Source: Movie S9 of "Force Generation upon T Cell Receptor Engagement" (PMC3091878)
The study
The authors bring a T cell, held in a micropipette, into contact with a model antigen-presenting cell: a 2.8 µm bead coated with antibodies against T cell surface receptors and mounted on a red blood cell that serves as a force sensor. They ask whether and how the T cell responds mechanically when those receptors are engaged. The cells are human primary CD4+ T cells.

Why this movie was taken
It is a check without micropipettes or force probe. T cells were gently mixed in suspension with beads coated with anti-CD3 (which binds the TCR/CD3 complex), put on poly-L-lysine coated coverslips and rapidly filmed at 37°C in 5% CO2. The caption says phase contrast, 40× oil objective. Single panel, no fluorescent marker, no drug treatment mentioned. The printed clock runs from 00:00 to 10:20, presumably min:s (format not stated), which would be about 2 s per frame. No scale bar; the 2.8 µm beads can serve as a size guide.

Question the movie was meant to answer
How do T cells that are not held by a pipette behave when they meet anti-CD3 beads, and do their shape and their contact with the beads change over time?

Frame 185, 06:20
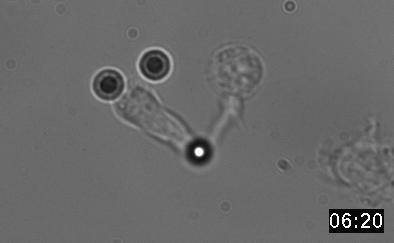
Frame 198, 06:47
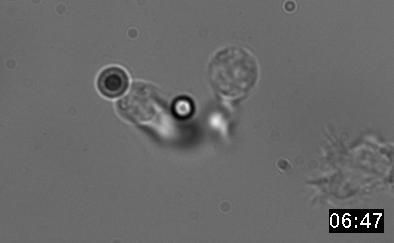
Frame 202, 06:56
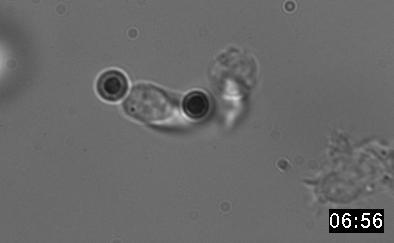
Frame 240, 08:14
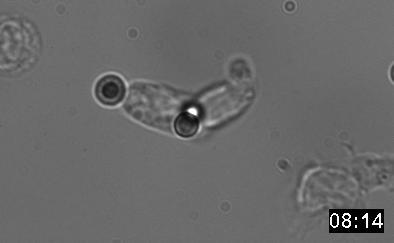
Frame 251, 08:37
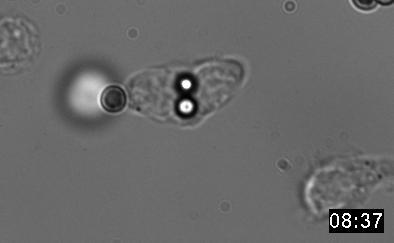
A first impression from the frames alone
A bead is moved from one pole of the cell to the other and joins the bead already there. Seen: after 06:29 the neighbour-side bead travels along the flank on a clear web and overlies the far pole at 06:56-07:04. Two beads are resolved at the junction by 08:02-08:14. The cell starts with a 2+1 arrangement of beads and ends with 1+2. Inference: separate TCR contacts may be gathered toward one pole, as if contacts compete or coalesce over the whole cell. The receiving pole is the one that had shown little clear protrusion. Tilt could fake part of the travel, but the final pairing persists to the end.

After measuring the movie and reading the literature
Bead swings across T cell beside second cell
In one T cell carrying three antibody-coated beads, one bead really does swing to the opposite end and stay next to the bead already there, but a second T cell was at that end too, so this single event does not show that a T cell gathers its contacts by itself.

The tests that would settle the interpretation cannot be run here: there is one such event in one cell, no other movie with several beads on a cell, no fixed or drug-treated movie and no membrane marker. What follows is seen unless marked as inference.

A human T cell carries three anti-CD3 beads, two in front and one at the far pole. One front bead really moves. For 188 frames it stays on the front part, at a median 0.17 of the way to the far bead and never closer than 8.2 µm in projection. Between frames 189 and 201 it goes to 0.88 of the way, while the two pole beads stay 12-14 µm apart. The two beads then remain side by side for about two minutes, to the end. No bead was seen arriving from solution. One correction: at 06:56-07:04 the overlap is projection, with the moving bead at surface level and the pole well out of focus. Real pairing is at about frames 209-216.

Gathering of contacts towards one pole is not supported. The same bead had already swung over its front partner and back. Those two front beads lay at contact distance at the same height for about 31 s and then parted, so only one of two such meetings lasted. The third bead was never gathered. The main stroke, 0.7 µm/s, partly reverses; the paper's protrusions grow at 0.12 µm/s and beads on fibroblast actin flow move at about 0.05 µm/s, so a swinging extension fits better than steady transport (inference). A second T cell reached the far bead from about frame 181 and finally closes on both beads. A later cell near several beads shows no gathering, though this is a weak test.

Against my own reading: pairing begins before the neighbour's body has visibly closed on the beads, and my attempt to measure the gap between the bead and the neighbour failed. Swing plus retention at the two-cell junction is therefore only the best guess (0.55); pulling by the neighbour (0.25), active gathering (0.1) and passive motion (0.1) remain.

The paper uses this movie only for dynamic tube-like protrusions and reports off-axis bead swings elsewhere. Figure S5 shows a fixed cell with beads at both ends and a second cell at one. I found no text on several beads per cell. What is left as new is a single example. Many multi-bead cells without neighbours, live, fixed and actin-inhibited, would be needed.

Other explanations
1. The neighbour T cell pulls b2 in (0.25). For: its protrusion is active beside the pole in 181-212 and b2 ends in the junction. Against: by eye only, a gap remains in 191-197 and b2 first moves towards b3 rather than the neighbour's body; the gap measurement failed, so thin or out-of-focus threads are not excluded.
2. Active gathering of TCR contacts by the first cell (0.1). For: the 1+2 end state lasts about 2 min. Against: b1 never gathered; 1 of 2 meetings came apart; motion fast and reversing; second cell confounds it. On the later left-hand cell, b1 and the nearer bead pair do not approach: distance from b1 to the outer bead of the pair 9.0 µm (frame 274) to 11.6 µm (frame 300). That is a weak test: attachment of the pair to that cell is not proven, and b1 is also held by the first cell.
3. Passive settling, flow or Brownian swing of a loosely held bead (0.1). For: three-dimensional, partly reversing motion. Against: b2 rises off the surface at 198-200 and 208-216; b1 moves little (95th percentile 0.40 µm per frame) and debris does not move. No fixed-cell movie to exclude it.
4. Tilt alone or a new bead from solution: rejected for the end state (continuous b2 track; two beads resolved before and after superposition; b1-b3 distance steady). Projection does explain the early overlap at 202-206.

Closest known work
PMC3091878 (source, opened by passages; nearest): same cells and beads, swinging protrusions then retraction and engulfment; it measures one bead per cell and does not discuss redistribution. 
PMC5299216 (opened by passages): poly-lysine beads carried rearward on fibroblast lamellipodia by actin flow at 46.6 ± 23.3 nm/s; surface bead transport, but steady and about 15 times slower than the 189-193 stroke, other cell and ligand. 
PMC3757496 (opened by passages): chemokine-induced capping of flotillins and PIPKIγ90 into the T cell uropod, half-times about 1 and 2 min; gathering of membrane proteins to one pole, not of beads. 
PMC2791175 (search entry only): TCR signal strength and polarization to a synapse; not bead competition. 
Left as new: a single example of a bead changing pole and lasting beside another at a two-cell junction. No paper on bead merging on a T cell was found, but the search covers only titles and abstracts of open papers.

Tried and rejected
Dark-blob detection split defocused beads into edges; replaced by defocus templates. Automatic b3 positions after 201 lock onto cell texture; not used. Automatic defocus grade is unreliable on single frames (b2 graded 6 at 197, 202, 207 where the picture shows a sharp dark bead); heights are read from images. b2-to-neighbour gap measurement invalid: constant 0.1 µm from the bead halo. Tracking of the inner bead of the left-hand pair was lost in about half the sampled frames, so only the outer bead is quoted. S2 and S5 opened for multi-bead comparison: single bead only.

